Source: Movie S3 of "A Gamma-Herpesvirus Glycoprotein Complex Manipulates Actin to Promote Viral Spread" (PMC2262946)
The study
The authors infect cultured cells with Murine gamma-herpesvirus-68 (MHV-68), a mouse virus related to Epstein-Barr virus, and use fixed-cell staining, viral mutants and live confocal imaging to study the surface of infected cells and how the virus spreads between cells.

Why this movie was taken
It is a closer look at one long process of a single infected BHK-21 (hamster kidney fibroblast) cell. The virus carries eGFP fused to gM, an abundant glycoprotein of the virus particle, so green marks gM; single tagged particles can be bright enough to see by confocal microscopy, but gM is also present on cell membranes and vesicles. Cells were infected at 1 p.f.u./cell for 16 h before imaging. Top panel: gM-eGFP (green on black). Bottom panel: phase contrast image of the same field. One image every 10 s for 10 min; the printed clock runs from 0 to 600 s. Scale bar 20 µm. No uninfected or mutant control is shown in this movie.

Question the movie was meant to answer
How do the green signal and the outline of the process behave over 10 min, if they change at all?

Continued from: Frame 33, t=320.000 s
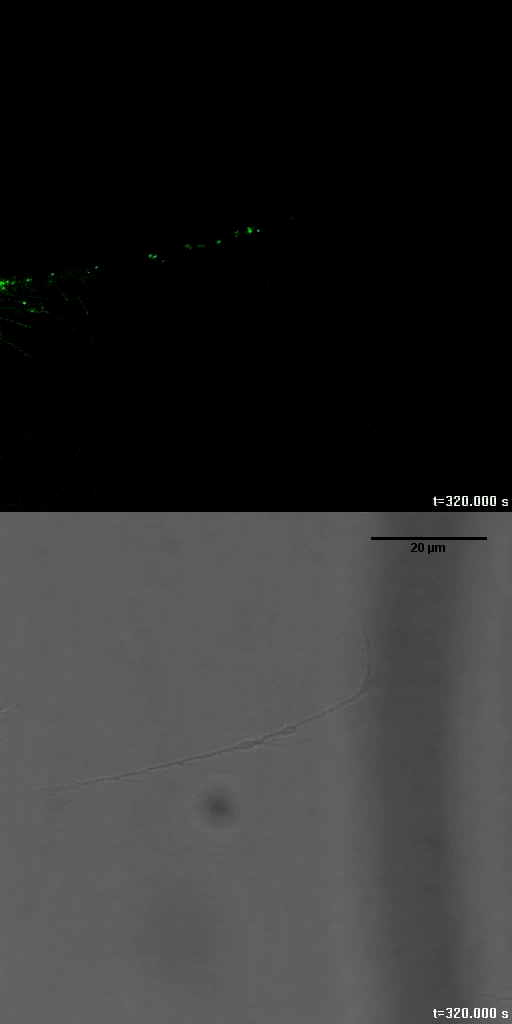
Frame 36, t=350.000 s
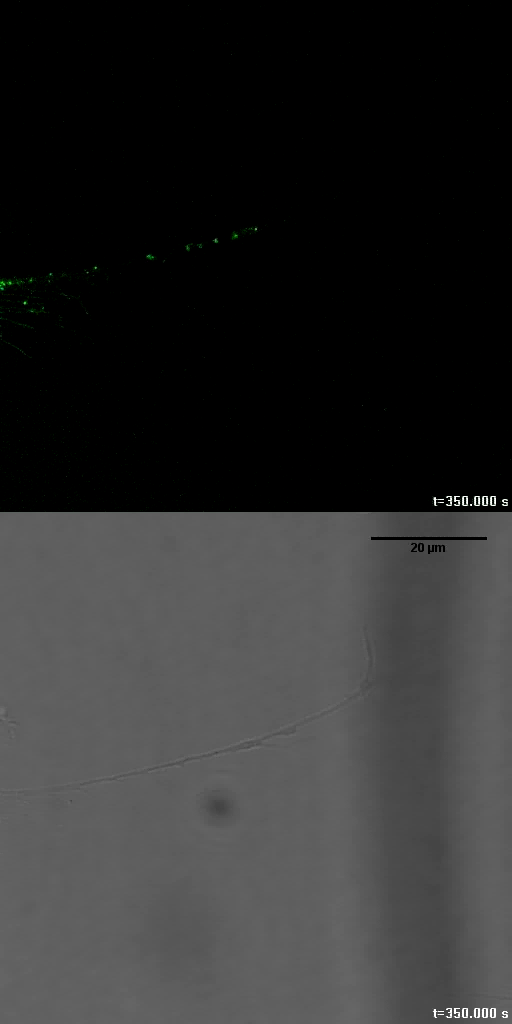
The process keeps its gM within the same three groups for another 30 s, while spots shift and rearrange inside them. In the last group, the bright central cluster gives way to a spot about 1 µm further out, already faintly present, as another spot nearer the cell becomes clearer; changing visibility in the confocal section explains this better than an advance, because the group's outer limit does not move outward. The innermost group's spots close up into one, a little under 1 µm nearer the cell than before, so the group creeps inward rather than standing still. No sustained outward transport is visible.

Beside the cell, a short gM-bearing filament nearly vanishes at 330 s, then returns along its old path. By 350 s it appears joined to its neighbour at a bend, so the two may be parts of one kinked filament seen in pieces earlier. The longer filaments keep their endpoints.

The upright tip becomes clearer without gaining height, so its extension is still paused. The cell-edge fold re-emerges about 3 µm into the field with a changed, hooked shape, probably another round of actin-driven ruffling.

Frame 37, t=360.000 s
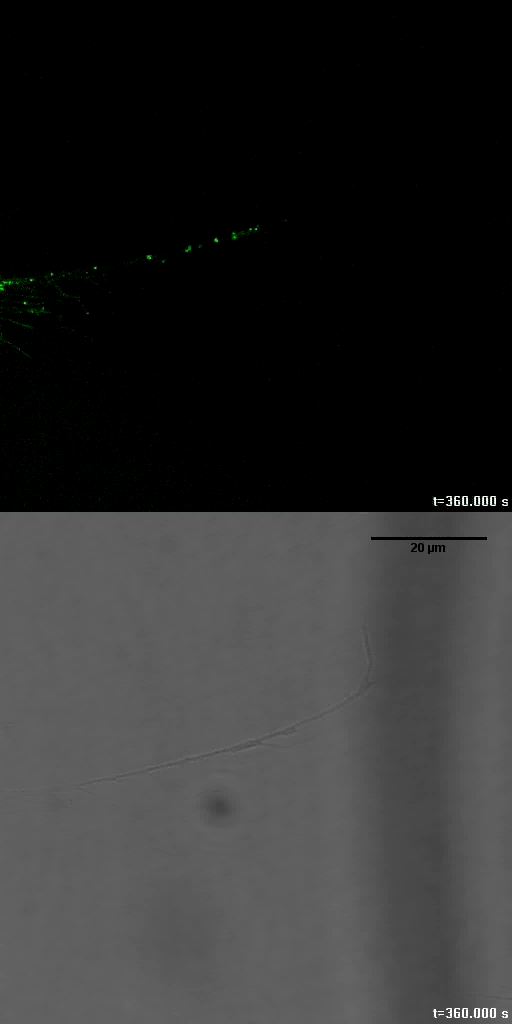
The process keeps its gM at the same stations while the thin filaments beside the cell become clearer. The kinked filament can now be traced along its earlier path back toward the shaft, about 9 µm in all, with a brighter gM spot at its far end. This supports the idea that the pieces seen earlier belong to one filament, probably a fine side branch. The end spot was already faintly present in the same place, so it looks like a held virion or vesicle coming into focus rather than one that travelled there. The other filaments brighten too without moving their endpoints, again favouring a focus shift over new gM.

A faint speck lies about 5 µm beyond the last group, close to where one appeared at 320 s; sparse held gM there is a little more plausible, though noise remains possible.

The upright tip holds its height. The cell-edge fold disappears from the field within 10 s, probably another ruffle collapsing, although the shaft near the cell also fades in phase, so focus may contribute.

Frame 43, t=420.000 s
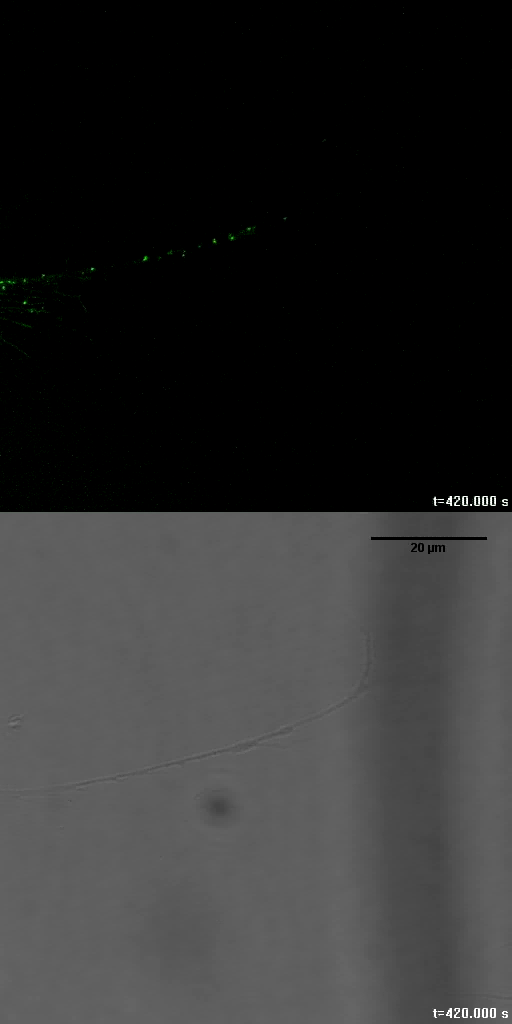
The process eases back slightly toward its cell and carries most of its gM with it, while one spot leaves the middle group and runs further inward. The swelling on the shaft shifts inward by nearly 1 µm in phase, and most spots in the outer groups move about 0.3 to 1 µm the same way. A bright spot and most filament ends beside the cell stay fixed, so stage drift is unlikely. This shared movement supports gM being attached to, or held within, the shaft. By contrast, a spot that separates from the middle group moves about 2 µm toward the innermost group, mainly after 390 s, while the spot beside it stays. Shaft movement cannot explain that difference, so this one is probably slipping along or inside the shaft.

The sharp distal corner relaxes into a curve. The upright tip straightens but loses about 1 µm of height, and from 400 s a very thin strand runs from its end back toward the cell for about 4 µm, so the end is probably bending over. Mild actomyosin pull or passive relaxation could link this to the shaft's shift.

The speck about 5 µm beyond the last group is clearer at 420 s. Its recurrence makes sparse, held gM there more likely than noise.

The cell-edge fold stays absent until 390 s, then re-enters about 4 µm by 400 s and changes shape, consistent with renewed ruffling.

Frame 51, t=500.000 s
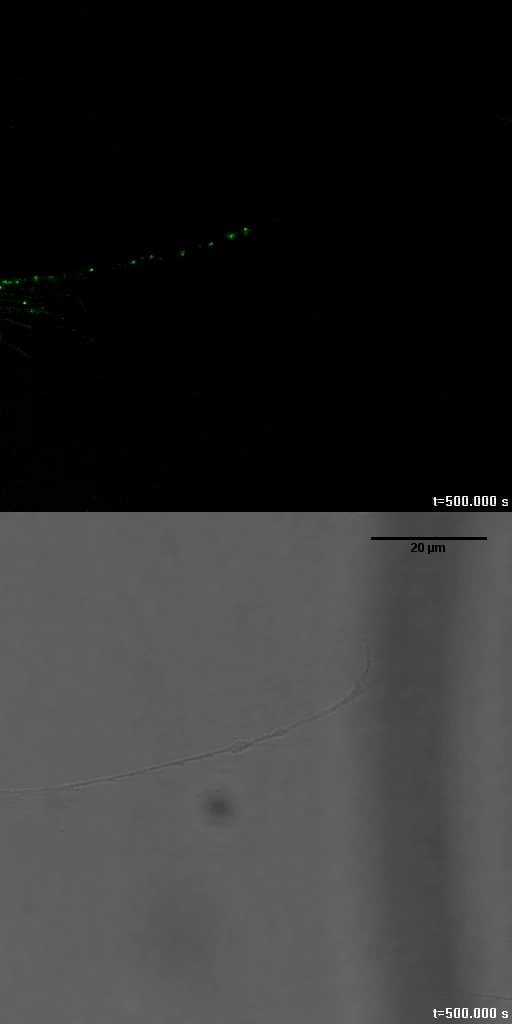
The process draws a little further back toward the cell, and two gM spots make directed inward moves along it. One in the innermost outer group slips by about 2 µm, mostly between 420 and 460 s, then hardly moves; the spot that had left the middle group follows for another 3 µm or so and enters the innermost group's territory. The swelling and the outermost spots shift inward by about 1 µm or less and the next spot toward the cell stays put, so shaft contraction alone does not explain it. At roughly 0.05 µm/s this is far slower than dynein in living cells, about 1.2 µm/s [PMC13016606], and close to virus drift on protrusions driven by retrograde actin flow, about 2 µm/min [PMC2518865]. The middle group's outer spot meanwhile steps about 1 µm outward by 470 s and then back inward, so movement is not strictly one-way.

The upright tip loses about 2 µm of height, while the thin strand at its end can be traced for about 8 µm back toward the cell, suggesting folding or bending more than loss. A thin side filament bearing gM stands out about 3 µm from the shaft near the cell from 420 to 470 s, then disappears although nearby gM stays visible, so it may have retracted or swung away.

The speck about 5 µm beyond the last group keeps returning, strengthening the case for sparse, held gM. The longer filaments beside the cell remain anchored. The cell-edge fold collapses by 430 s, with only a faint reappearance at 470 s.

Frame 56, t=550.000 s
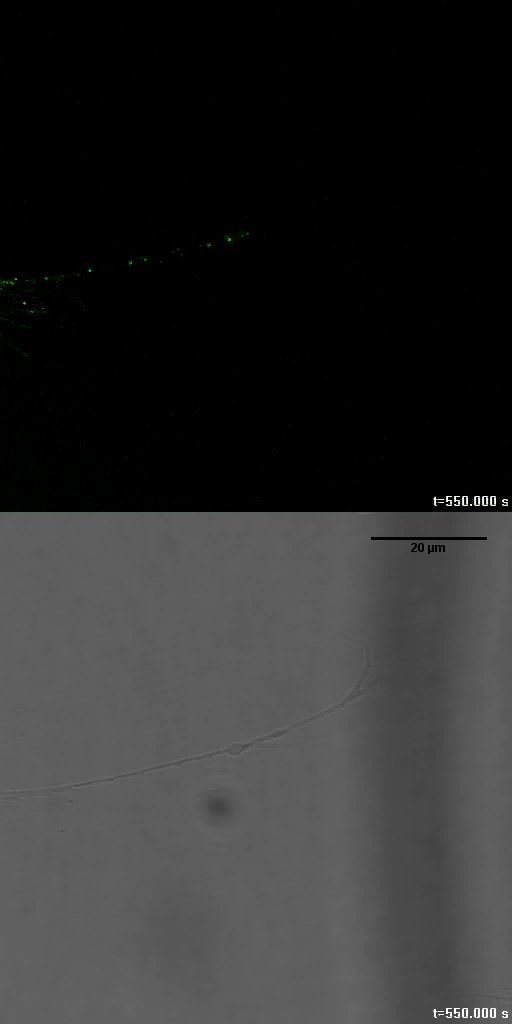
The process keeps drawing back slowly toward its cell, and its gM goes with it. The thickened part of the shaft moves inward by about half a micrometre and becomes more compact. Most outer gM spots shift about 0.3 to 1 µm the same way, while the filaments beside the cell keep their places. This again fits virions or vesicles held on or in a gently contracting or relaxing shaft. The innermost group's leading spot, which slipped inward earlier, shows no second run of that size, so its movement was brief.

By 550 s the last group's outer spots and part of the middle group dim, probably by leaving the section. A faint spot between the inner and middle groups, about 1 µm off the shaft line, is visible again from 540 s. A spot at nearly the same place was seen between about 270 and 400 s and has hardly moved while others slid past it, so it probably sits on an anchored side projection.

The tip stays hooked, with its very thin strand still running about 8 µm back toward the cell, so the earlier loss of height looks more like folding than retraction. The cell-edge fold does not clearly return.

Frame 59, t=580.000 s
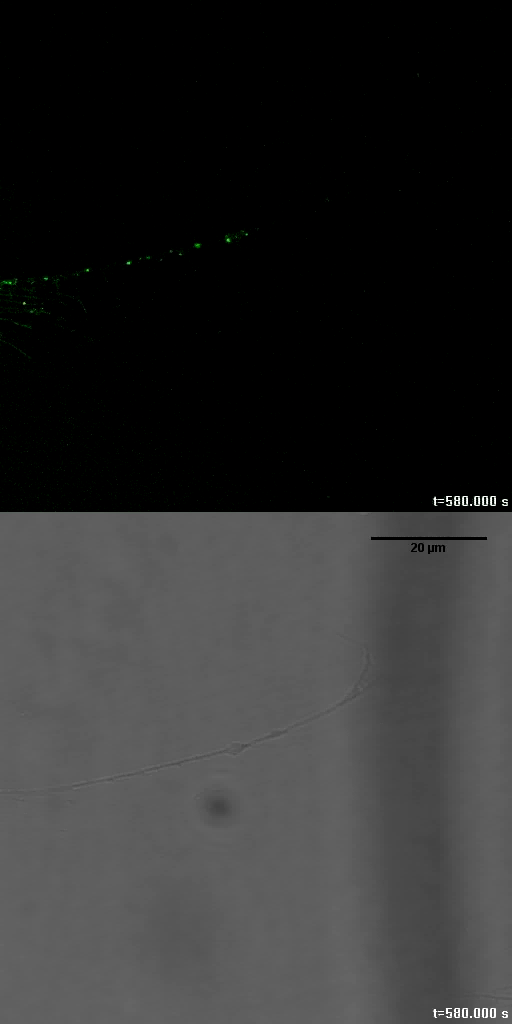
The process pauses its draw-back, yet a gM spot in the middle group still moves toward the cell. The thickened shaft and the last group's brightest spot barely move, while this spot shifts inward by about 2 µm, slowly until 570 s and then by over 1 µm in the last 10 s. At roughly 0.1 µm/s in that last step, it is again slower than typical microtubule transport. It could be a virion on the surface coupled to retrograde actin flow, or a vesicle inside; because it also brightens, a second particle entering the section is possible. This is the spot that had moved outward earlier in the movie, so the same stretch of shaft permits movement both ways.

The last group's outer spots return near their old positions, so their dimming at 550 s was probably defocus. A faint speck lies on the line of the process about 15 µm further out, close to where specks appeared before, so sparse, held gM is likelier there than noise.

The kinked filament beside the cell becomes clearer along its old path. The tip stays hooked, and its thin strand shortens from about 8 to 5 µm, by retraction or by leaving focus.

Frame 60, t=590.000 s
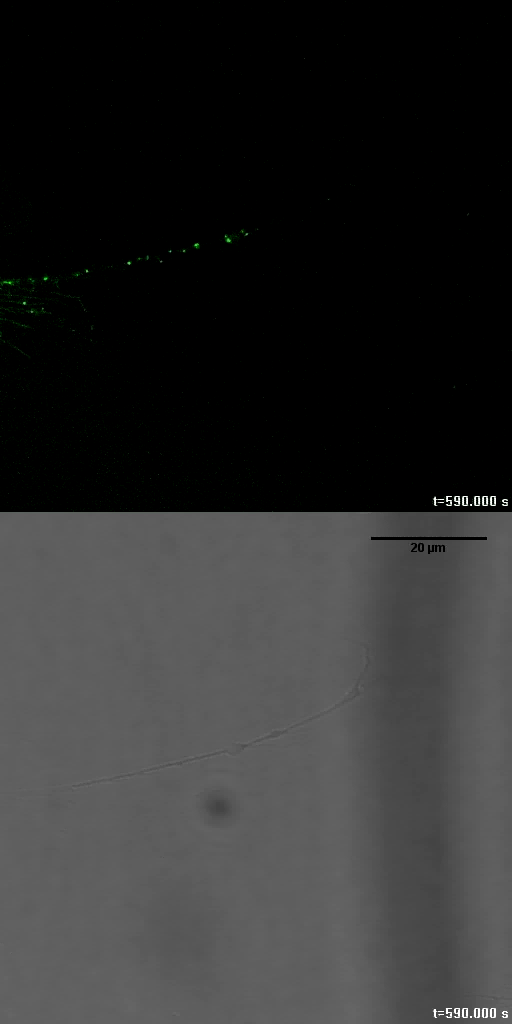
The process stays where it was for these 10 s and holds its gM, so neither the draw-back nor the middle-group slip continues. The middle-group spot that had moved over 1 µm toward the cell now shifts barely at all, which suggests a brief slip of a tethered virion or vesicle rather than a sustained run, though a particle swap remains possible. The last group and the thickened shaft also keep their places.

Beside the cell, several thin filaments show gM more sharply along their old paths, and the kinked one regains a faint spot near its far end. The shaft nearest the cell meanwhile fades in phase. These opposite changes fit a small focus shift, with the filaments perhaps at a different height from the shaft, better than new gM delivery or local shaft loss.

The tip stays hooked. Its thin returning strand looks shorter and fainter, but defocus could explain that as well as retraction. The cell-edge fold remains absent.

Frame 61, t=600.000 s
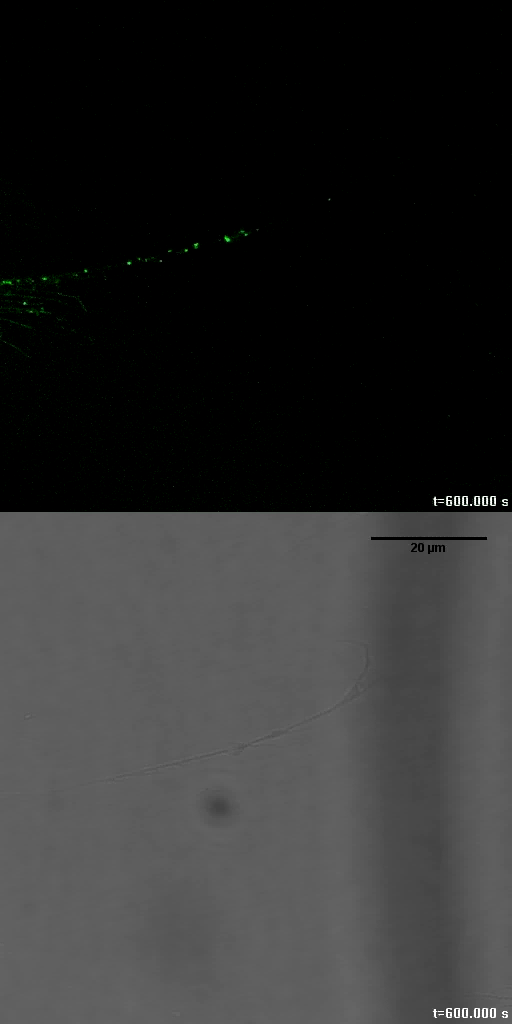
The process ends the movie still holding its gM. All three outer groups keep their stations over these last 10 s, and the middle-group spot makes no further slip. Beside the cell, the kinked filament's outer segment becomes more continuous along its old path, while the faint spot past its end is lost, probably through a small focus shift. The shaft nearest the cell and the swelling also fade in phase. The strand returning from the hooked tip is clear for about 5 µm.

Over ten minutes, the process persisted while its tip shortened, re-extended and hooked over, and its outer shaft drew back by about 2 µm in the second half. gM moved unevenly: several spots drifted or slipped inward by 4 to 8 µm, the last group stayed with the swelling and moved back with it, and one middle-group spot made outward steps of 1 to 2 µm before returning. None ran steadily toward the tip. This fits virions or vesicles attached to a long-lived extension and carried slowly toward the cell, though the movie cannot tell surface from interior. It shows no transfer to another cell and, without a control, cannot show that infection produced the process.

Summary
A BHK-21 cell 16 h after infection carries gM-eGFP along a slender process and thin filaments, as spots that could be virions or gM-bearing vesicles. Over ten minutes the process persists while much of its gM moves slowly and unevenly toward the cell. Assuming identities hold, the innermost outer group shifts inward by about 6 µm, an isolated spot nearer the cell by nearly 5 µm, and another near-cell spot by about 7 µm in the first 4 min. One spot leaves the middle group after 390 s and travels into the innermost group. Averages are roughly 0.5–2 µm/min, with slips of 2–3 µm/min. The last group behaves differently: its brightest spot stays on the swelling until about 340 s, then its spots and the swelling draw back together by about 2–2.5 µm. One middle-group spot steps outward by about 2 µm (140–290 s) before returning. A spot on the filaments beside the cell stays fixed, arguing against stage drift. gM brightness repeatedly falls and recovers, mostly through focus. The tip shortens or folds (40–140 s), re-extends to about 10 µm (200–310 s), then bends over into a fine returning strand (from 400 s). The neighbouring cell edge probably ruffles until about 420 s, with a faint return at 470 s.

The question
The movie answers the question partly. Both signals change, but differently. gM moves mostly toward the cell, with brief outward steps and no sustained outward run. This is clearest when 0, 140, 270, 420 and 600 s are compared: the innermost group shifts progressively toward the cell, whereas the last group stays with the swelling, and a different spot, on its cell side, becomes the brightest. The process keeps its course, its outer shaft is still for about 5 min and then draws back by about 2 µm, and its tip extends or unfolds (270 and 420 s) and hooks (600 s). Beyond the last group, only two sparse, faint sites of gM recur, and the upright tip shows none. Ten-second sampling and a thin section leave individual identities uncertain and could miss fast runs lasting a few seconds. The movie cannot distinguish virions from vesicles or surface from interior, and shows neither transfer to another cell nor, without controls, a viral cause.

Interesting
1. In the first 5 min, gM drifts inward while the swelling stays still, so some gM moves relative to the outer shaft; later the outer shaft itself draws back. The speeds approach the 2.2 µm/min of papillomavirus particles carried on HeLa protrusions by retrograde actin flow [PMC2518865] and lie far below dynein's 1.2 µm/s [PMC13016606], though slow internal transport is possible. In a closer movie of the same process, taken slightly later, most spots again drift slowly inward while one lying over 1 µm beside the shaft stays fixed, so some gM there sits outside the main shaft, perhaps on a side projection. I am confident of the drift, but not its mechanism. Faster volumetric imaging with an actin marker, myosin II or actin inhibitors, and antibody labelling of surface gM on live cells would test it.

2. The edge fold shows little detectable gM, whereas neighbouring thin filaments carry it; gM there follows the general focus changes and not the fold's advances. gM or virions may favour filaments over ruffles, or the fold may lie outside the confocal section. Confidence is low. A membrane dye with z-stacks, then electron microscopy, would help.

3. The tip changes shape repeatedly while the shaft persists, perhaps probing for neighbours, and grows or unfolds without visible gM. I am confident that it moves, but growth and folding are not separated. Three-dimensional membrane imaging, comparing uninfected cells and infected cells with neighbours nearby, would test both this and any effect of infection.

